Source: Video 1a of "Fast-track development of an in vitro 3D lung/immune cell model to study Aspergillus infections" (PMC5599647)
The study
The authors grow primary normal human bronchial epithelial (NHBE) and small airway epithelial cells on porous Transwell inserts at an air-liquid interface (ALI), either with medium pumped through the chamber (perfused) or without flow (static). They compare how the epithelia develop, then add immune cells and the fungus Aspergillus fumigatus to study infection.

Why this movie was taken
It is the perfused half of a perfused versus static pair (1a and 1b) comparing the surface of live NHBE cells; the text places the comparison at day 7 in ALI. No immune cells or fungus are mentioned for this movie. Single panel, one red channel: fluorescently labelled wheat germ agglutinin (WGA), which binds glycoproteins of the cell membrane and is used here to stain the cell surface, including any cilia. Assignment to 1a rather than 1b rests on the file caption; no condition is printed in the frames. 27 frames; frame interval and total duration are not given. Scale bar 10 µm.

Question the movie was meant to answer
What does the stained surface of the live perfused epithelium look like, are cilia visible, and is there any movement?

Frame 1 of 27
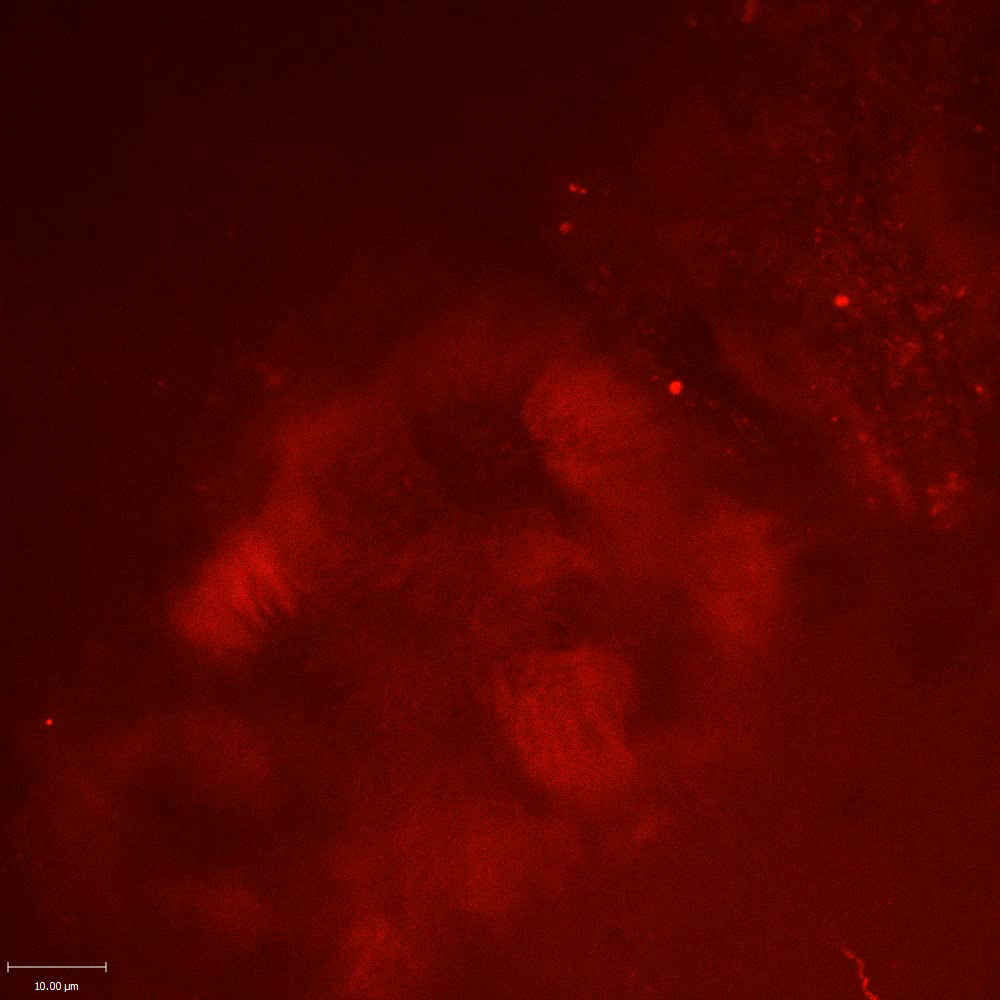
This is the air-facing surface of a human bronchial epithelium, grown from basal progenitors that differentiate at the air-liquid interface into ciliated and secretory cells. A mature ciliated cell carries a couple of hundred motile cilia, each about 6-7 µm long. Dynein motors bend them, and in healthy airways they beat roughly 10-20 times a second to move mucus. WGA binds sialic acid and N-acetylglucosamine, so it outlines cilia, microvilli and glycocalyx, but also mucins. In static cultures cilia often take two weeks or more to appear, so the question is whether perfused cells already bear cilia by about day 7, and whether these move.

The epithelium already appears to be partly ciliated. Several WGA-rich patches, some 10-15 µm across and so about the size of one cell's apex, stand apart from dimmer neighbours, and at least two are finely striated along one direction, as expected of ciliary tufts lying partly in the focal plane. Hazier patches are probably tufts out of focus on an uneven surface. The granular region beside them may be non-ciliated apical membrane or mucus, and the bright dots secreted droplets or shed membrane. One frame cannot show beating, and fast motion during scanning could itself create or distort the striations.

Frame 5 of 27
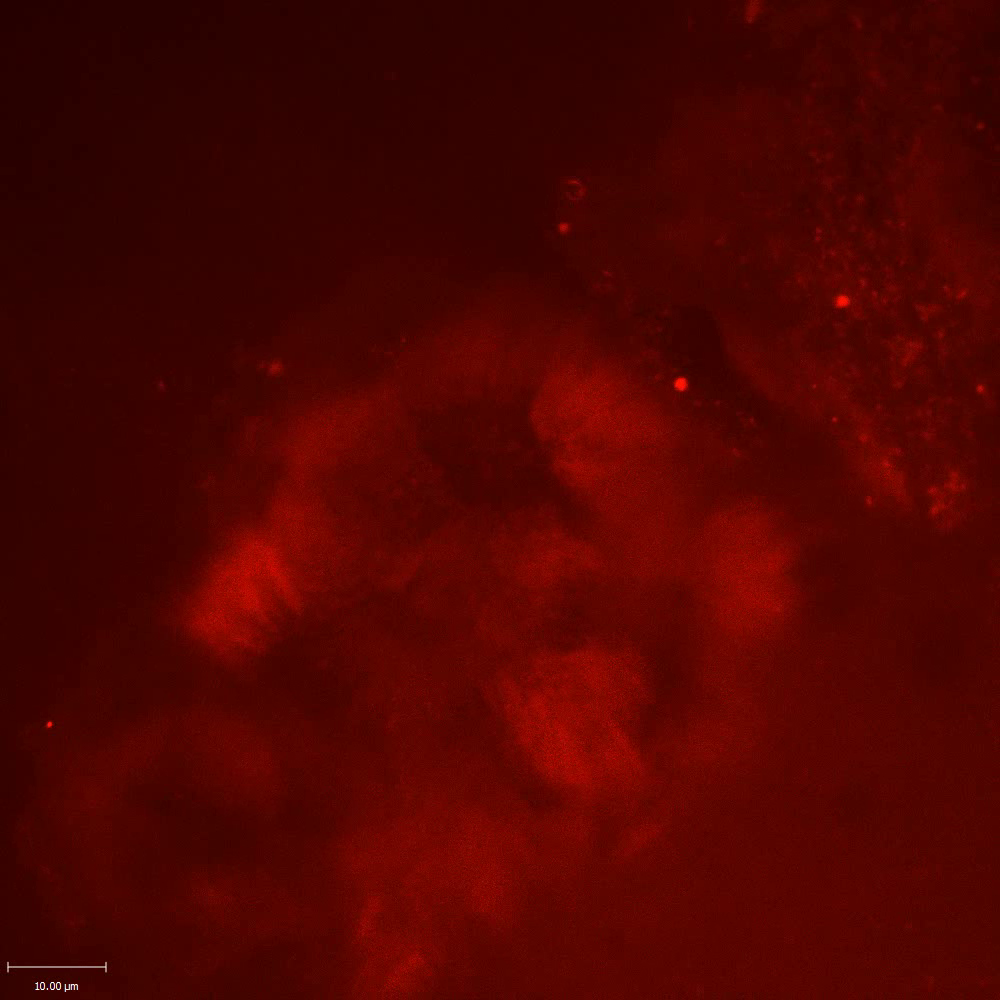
The ciliated cells keep their tufts in place within the patch while the WGA pattern inside some of them changes. In the central tuft the fine striations come and go from frame to frame and its margin is reshaped, as expected if cilia are bending and each scan catches a different mix of beat phases. The hazier patches along the rim of the ciliated patch change too, whereas its dim centre and the granular region stay nearly constant, so a change of focus across the whole field is an unlikely cause. The patch-edge tuft mostly holds its pattern, including dark slits already present at the start. The unknown frame interval rules out a beat frequency.

The tufts and one nearby droplet also shift together by about 0.5-0.7 µm toward the granular region, where the large droplet moves only about 0.1 µm. Simple stage drift would move both, so the ciliated patch is probably being slightly displaced or deformed.

The fluid above is probably moving too: a wavy trace beyond the tufts disappears after the first frame, like a loose particle smeared by scanning. Near the granular region, a paired spot becomes a small broken ring, perhaps a tethered particle circling, or a vesicle changing focus. Diffusion or external flow could also move such particles.

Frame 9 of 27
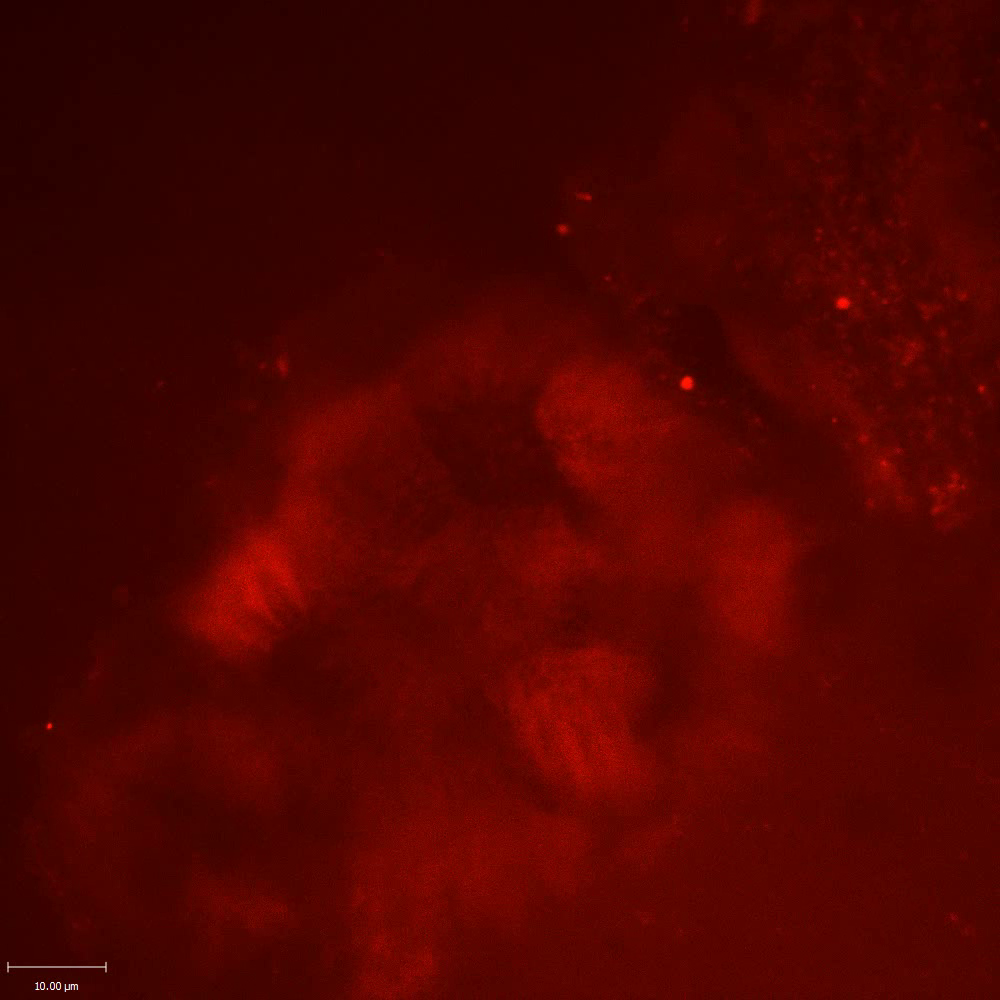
Some ciliated cells are probably beating throughout this interval: the central tuft stays anchored while the WGA pattern within it is redrawn, especially over the later frames. Striations give way to a smoother surface, then to coarser bands that persist in altered form. Hazy stretches along the rim change as much, while the dim centre of the patch and the granular region hold still. Such local change without net travel fits bending cilia sampled at different beat phases better than focus drift, but slow scanning cannot resolve a stroke or show whether neighbouring cells are coordinated.

The patch-edge tuft behaves differently. The dark slits along its inner side, present from the start, widen gradually between two lasting bright prongs. Its inner margin probably shows the rooted bases of ciliary bundles, where a beat moves little.

The ring-like particle becomes a spot, a pair and then a short streak about 1.5 µm away, while its neighbour hardly moves. This favours a loosely tethered particle being jostled over a mere focus change. Other faint specks appear briefly over different areas, so the surface fluid is probably moving; ciliary driving, diffusion and perfusion remain possible causes.

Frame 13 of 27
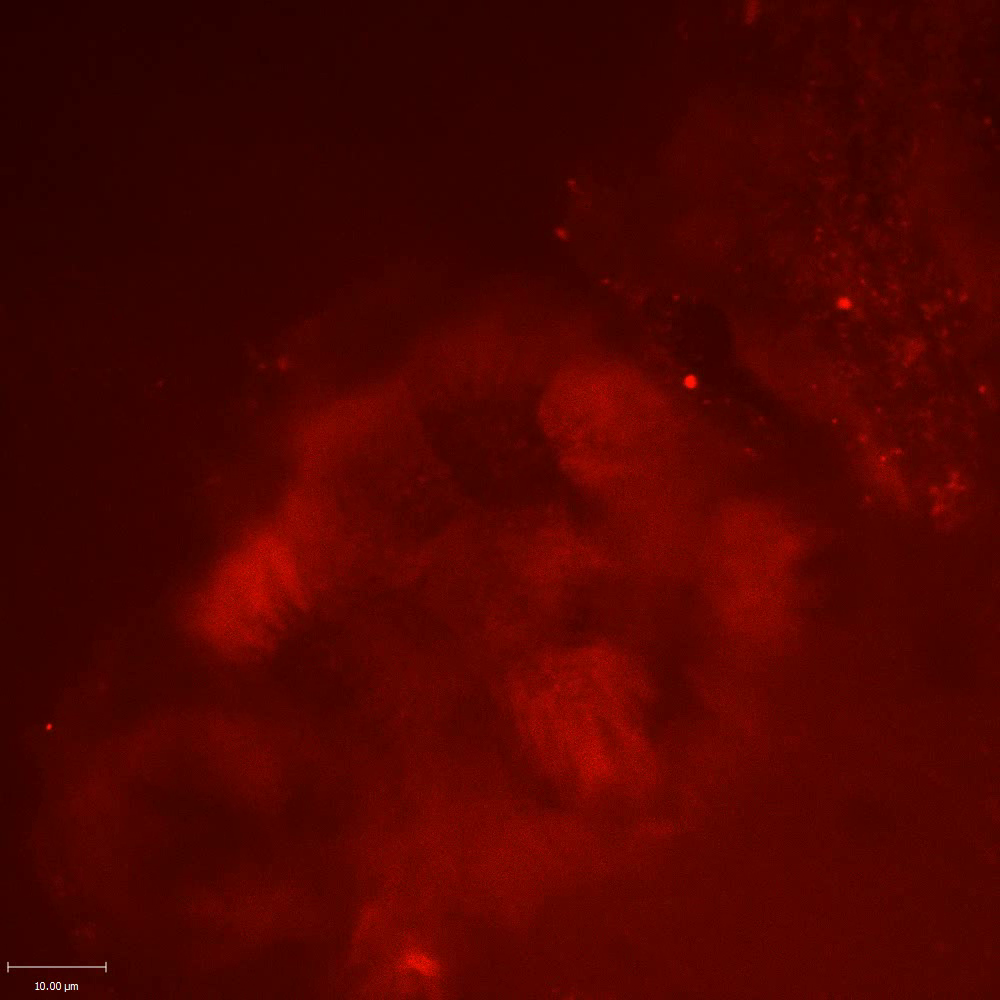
The central tuft keeps rearranging, consistent with continued beating: its oblique bands are redrawn at the start of the interval and then held, with smaller changes, over the last three frames. The patch-edge tuft changes much less, keeping its two bright prongs and the slits between them along the same inner margin. That lasting margin fits anchored ciliary bases, though sampling at different beat phases cannot reveal stroke direction or rate. The whole patch moves about another 0.4 µm toward the granular region.

At the far margin of the ciliated patch, a compact WGA-rich body brightens over the last two frames and lies about 3 µm farther inward in the second. This stretch of rim has been among the most changeable parts of the field from the start, so a tuft tilting into focus is a strong candidate; a mucin clump or shed membrane carried over the cells is the alternative, and two positions do not establish transport.

The jostled particle shifts about 2 µm while its neighbour stays close to its previous place, supporting loose tethering. Other specks beyond the patch appear for only a frame or so, so the surface fluid is probably still moving, with its driver unresolved.

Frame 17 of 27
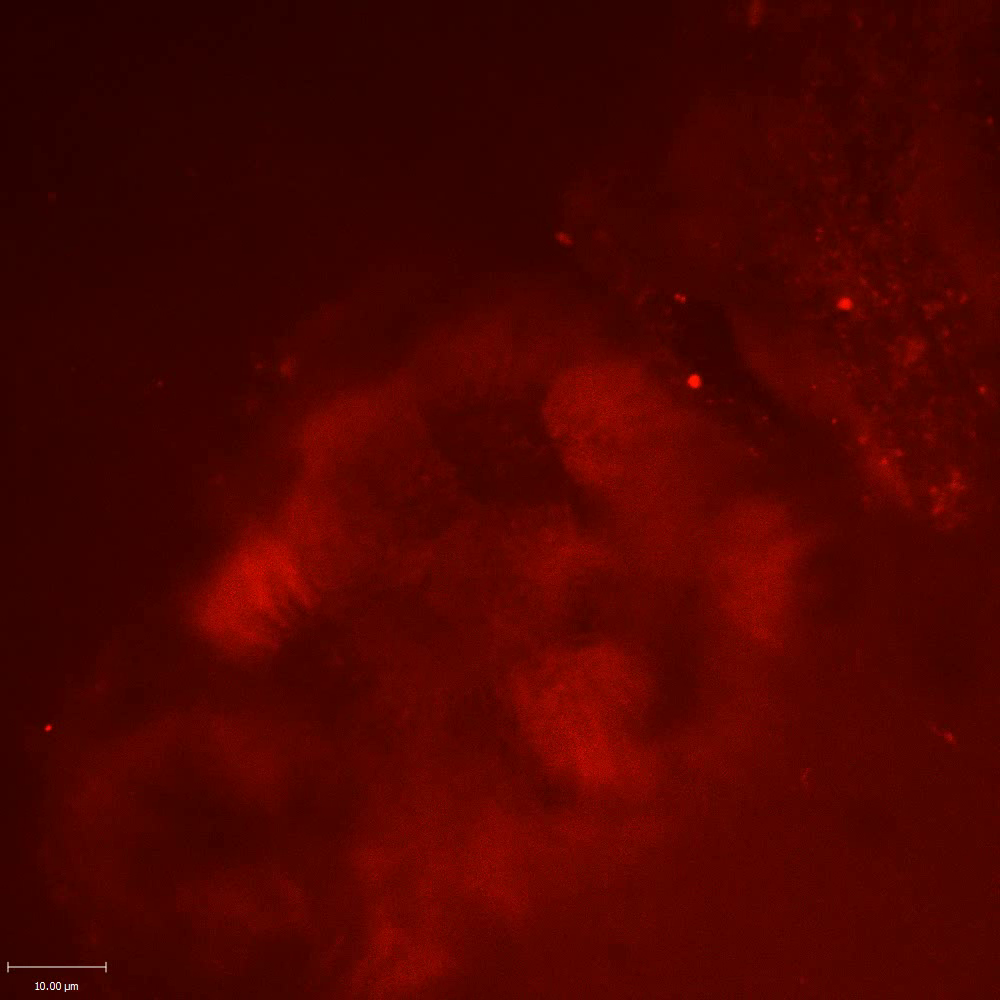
The ciliated cells keep redrawing the central tuft about the same position, and some arrangements recur. Its coarse oblique bands give way to a finer texture, then one frame before the last a bright band flanked by dark slits appears, closer to the arrangement seen seven frames earlier than to the frame before or after it, and the tuft smooths again. Such a return fits cilia repeatedly bending through similar positions better than one-way focus drift or progressive damage. The patch-edge tuft keeps its prongs and slits, with only gradual change.

The WGA-rich body at the far margin does not continue inward: it dims, brightens again near its earlier position, then becomes diffuse. A tuft moving in and out of focus, or a tethered mucin clump, now looks likelier than transported debris.

A new compact WGA-rich body, faint at the end of the previous interval, brightens at the tip of the dark cleft between the patch and the granular region, and stays there. It may be mucin or membrane caught in the cleft, or a structure rising into focus. Meanwhile the jostled particle fades almost to nothing and its neighbour elongates.

In the fluid beyond the patch, specks and a thin, wavy trace appear too briefly to follow. Perfusion, diffusion and ciliary driving cannot be separated. The granular region's larger droplets stay put.

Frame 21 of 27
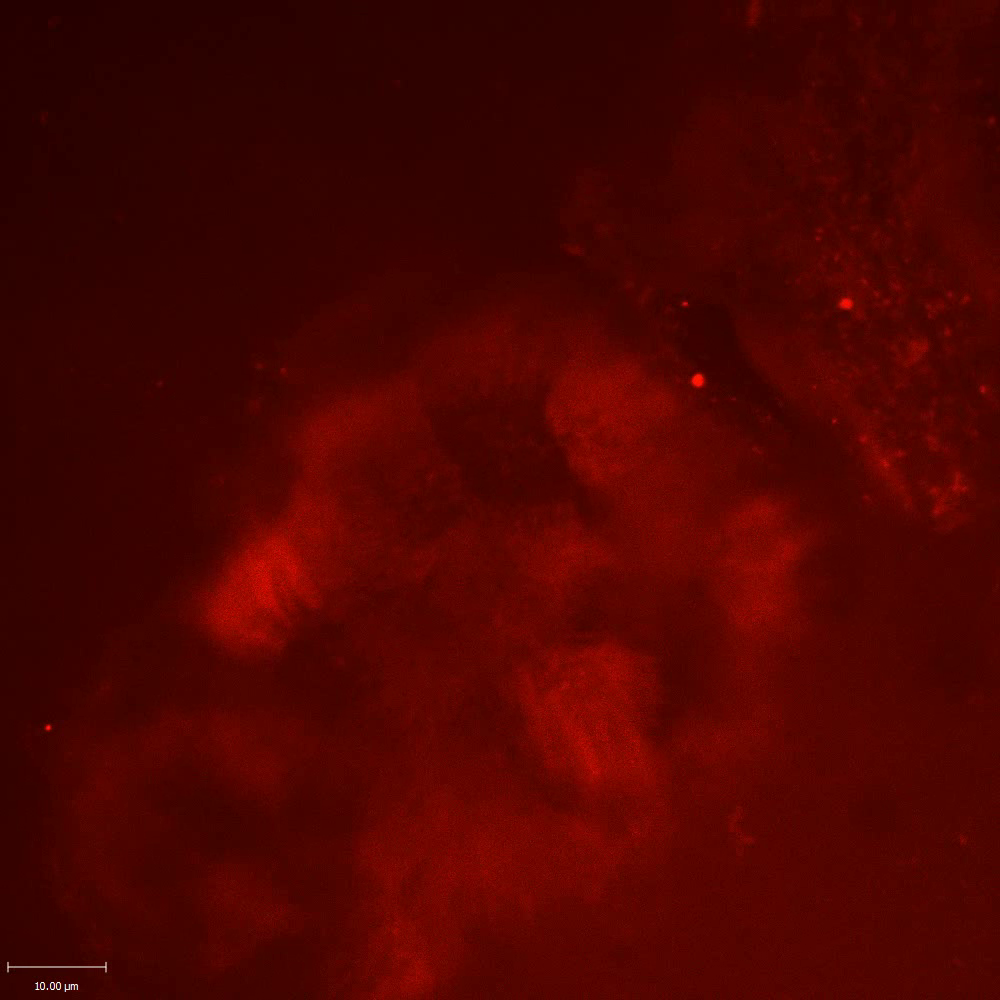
The ciliated cells are probably still beating: the central tuft keeps its place while the arrangement inside it changes repeatedly. It goes from smooth to obliquely banded in the next frame, softens over the following two, then shows distinct bands again along much the same axis. This return strengthens the case for cilia bending about anchored bases and shows no sign of activity fading; the steady granular region makes a focus change across the whole field unlikely, though local height changes remain possible. In the patch-edge tuft the slit between the bright prongs deepens gradually, a slower change that may be bundles parting.

The surface fluid also appears to keep moving. A cluster of WGA-rich specks lies over the lower end of the patch for one frame only, probably mucin or shed membrane passing through the focal plane. In the last frame, a broken, bent trace about 5 µm long appears beside the patch. If this is one particle smeared by scanning, its bends suggest reversals that steady flow alone would not produce; diffusion, cilia-driven fluid or a floating mucus strand could explain it.

Near the granular region, the previously steady neighbour of the jostled particle slides nearly 2 µm along the border and dims, so it is either coming loose or sinking out of focus.

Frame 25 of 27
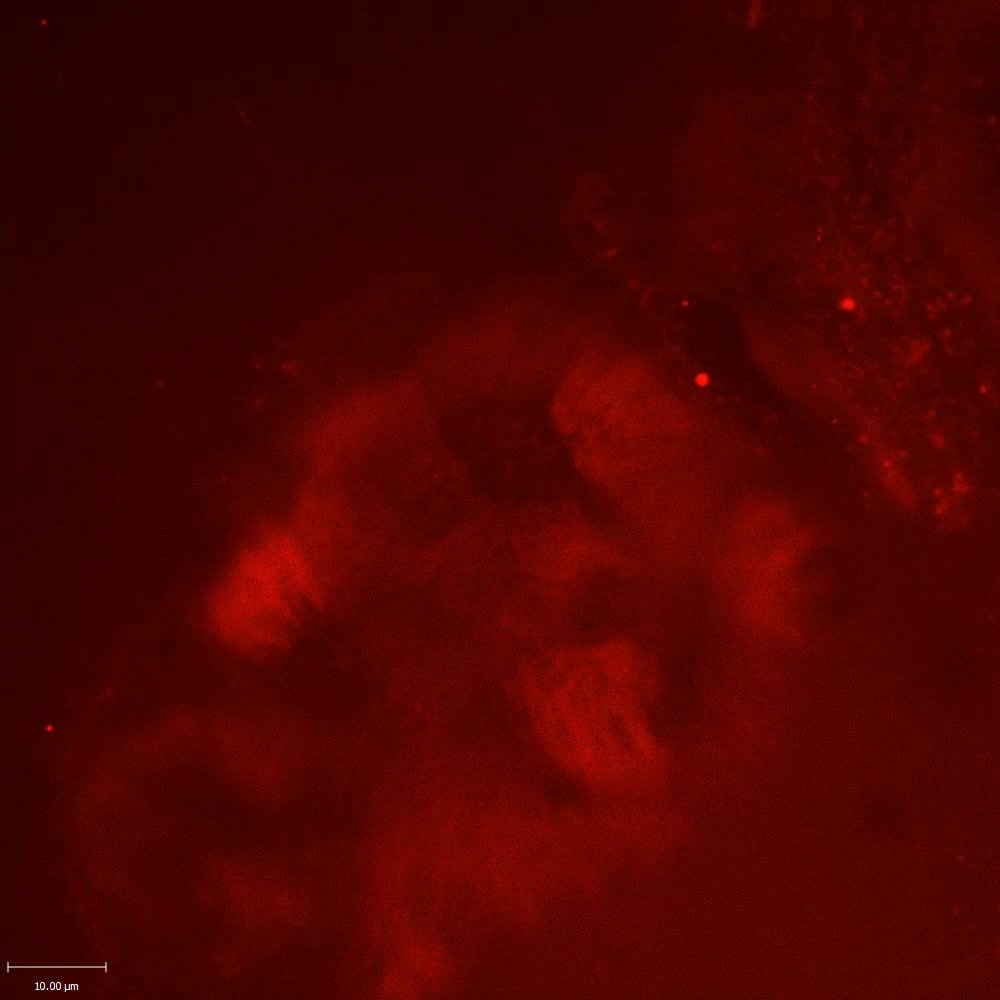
The ciliated cells are probably still beating, and the central tuft keeps changing about a fixed base without visibly lessening. It retains its oblique grain throughout, softens one frame before the last, then opens a sharp dark slit near its lower outer corner, as fits ciliary bundles parting and closing at different beat phases. The patch-edge tuft again changes little: the slit between its prongs breaks gradually into shorter, finer ones along the same inner margin.

The bent trace beside the patch is gone by the next frame, when a similar faint trace lies over 10 µm away. They could be one drifting mucus strand or two particles, so no flow direction follows.

The dimming particle near the granular region is lost from its place in the first of these frames, while a faint lobed outline stands out beside that site. This suggests that the local focal height is changing, which could hide the particle without its being released.

The droplet beside the patch creeps about 0.4 µm, together with the patch, but the large granular-region droplet moves about 0.2 µm the same way. Some of this small displacement is therefore probably shared drift, not deformation of the ciliated patch alone.

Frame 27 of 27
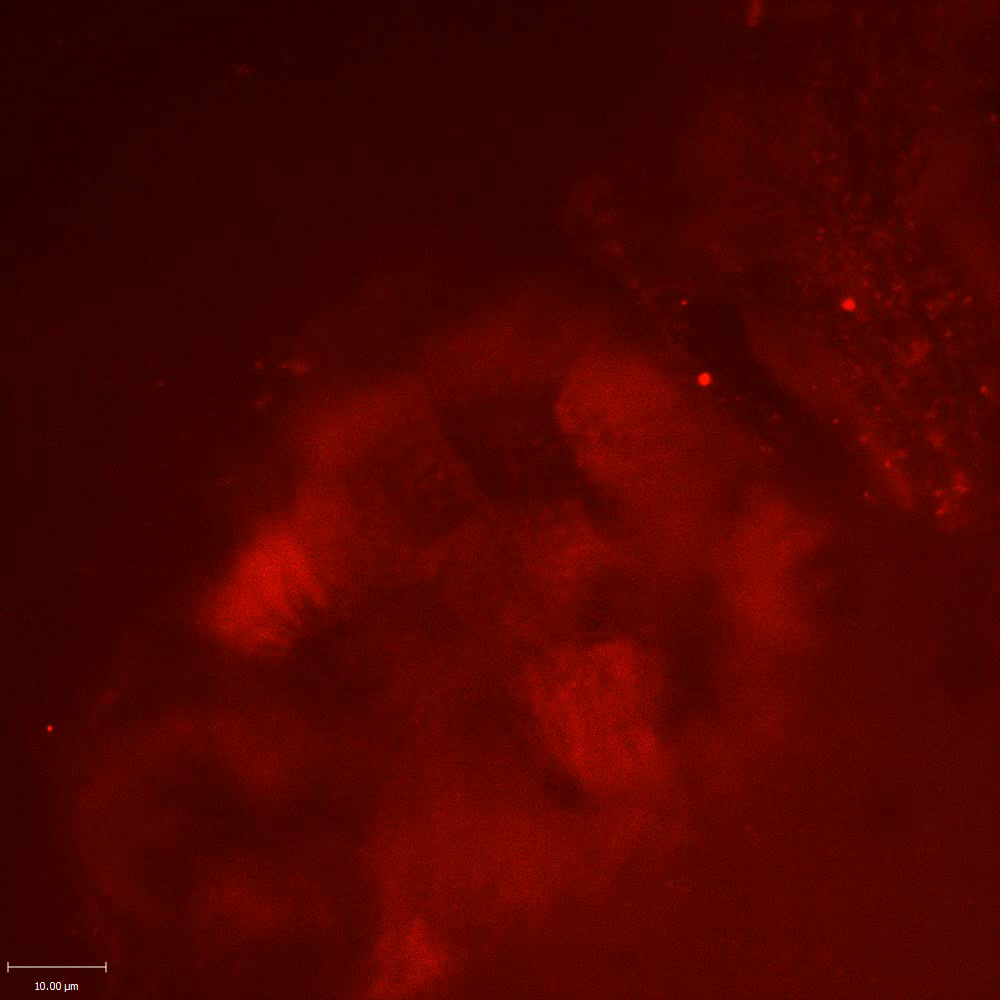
The ciliated cells are probably still beating as the movie ends, with their tufts anchored and no sign that the frame-to-frame change is lessening. In the central tuft the sharp dark slit closes in the next frame, and only a faint one reopens near the same corner in the last. The patch-edge tuft still carries its two bright prongs, with fine slits between and beside them along the same inner margin; their persistence suggests bundle bases or a steady arrangement of cilia, not a caught stroke.

In the surface fluid, a faint trace beyond the patch appears at successive positions about 5 µm apart in total, leading away from the patch. If it is one particle it is drifting, but its driver remains unknown. The compact body at the tip of the cleft beside the granular region stays where it lodged.

Overall, this perfused epithelium probably bears motile cilia around much of the rim of a raised patch, whose centre stays quiet, beside a granular region where most of the surface shows no such motion. Showing that perfusion hastened ciliation needs the static culture, and beat frequency or coordination needs faster imaging.

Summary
This airway epithelium probably contains ciliated cells, whose motile cilia would normally move mucus, set around the rim of a raised patch beside a granular region. WGA labels surface glycans, including those on cilia (PMC7468155) and mucins. The central tuft and hazy patches along much of the rim, most of all its far margin, are redrawn from frame to frame. The centre of the patch and most of the granular region stay steady, which argues against a focus change of the whole field. The central tuft is striated in frames 1 and 9, smoother at 17 and banded at 21. Frame 16 resembles frame 9 more than it resembles its own neighbours. These changes probably reflect bending cilia sampled at different beat phases, with no visible decline. The patch-edge tuft is different: its bright prongs and the slits between them last the whole movie and change only gradually, so they show ciliary arrangement better than beating.

The patch as a whole shifts steadily by about 3 µm from frame 1 to 27, while the granular droplet moves under 1 µm. Brief specks and wavy traces suggest moving surface fluid, without identifying its driver. No real times can be given, because the frame interval is unknown.

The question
The movie largely answers the question. The stained surface is uneven: hazy and striated WGA-rich patches ring a dimmer centre, beside a granular region with bright droplets. Cilia are probably visible as tufts, although individual cilia are not clearly resolved. Movement is clear, and ciliary beating is its likeliest cause in the central tuft and rim; local height changes are not excluded. In the static companion movie, flat angular cells keep nearly the same texture throughout, with only small, weakly changing spots. The area whose brightness typically changes by over 3% between frames is about 1,100 µm² here and about 100 µm² there. That agrees with more ciliary activity under perfusion, but it compares one field of each, with unknown frame intervals. Beat frequency, coordination and directed mucus transport cannot be judged.

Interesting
1. The ciliated patch and its adjacent droplet move about 3 µm toward the granular region, almost as one body, while a small spot on the opposite side moves about 0.6 µm. The relative movement is clear; its cause is not. Cell rearrangement, a loosely attached cluster or displacement by flow are possible. Z-stacks with a junction marker, with flow on and off, would separate them.

2. The changing patches form an incomplete ring around a quiet centre, and the tufts differ in striation direction. A companion movie of perfused epithelium shows a similar island of cells with a WGA-rich fringe at its border, so the patch is probably a dome cut by the focal plane, with cilia projecting from its flanks. Different striation directions would then partly reflect viewing angle, not necessarily immature planar polarity. Confidence is moderate for the dome and low for polarity. 3D imaging with basal-foot orientation, acetylated tubulin and VANGL1 staining would test this.

3. Two particles near the granular region are distinct in frames 1 and 9, only one is obvious by frame 17, and it is lost after 21, while a faint lobed outline appears beside the site. Another compact body appears nearby, at the tip of a cleft, around frames 13-15 and stays. The particles may be mucin or shed membrane released from a tether, but a local change of height could also explain all three changes, so release is uncertain. Fast volumetric tracking with a MUC5AC or MUC5B label, with and without dynein inhibition, would test identity and ciliary driving.

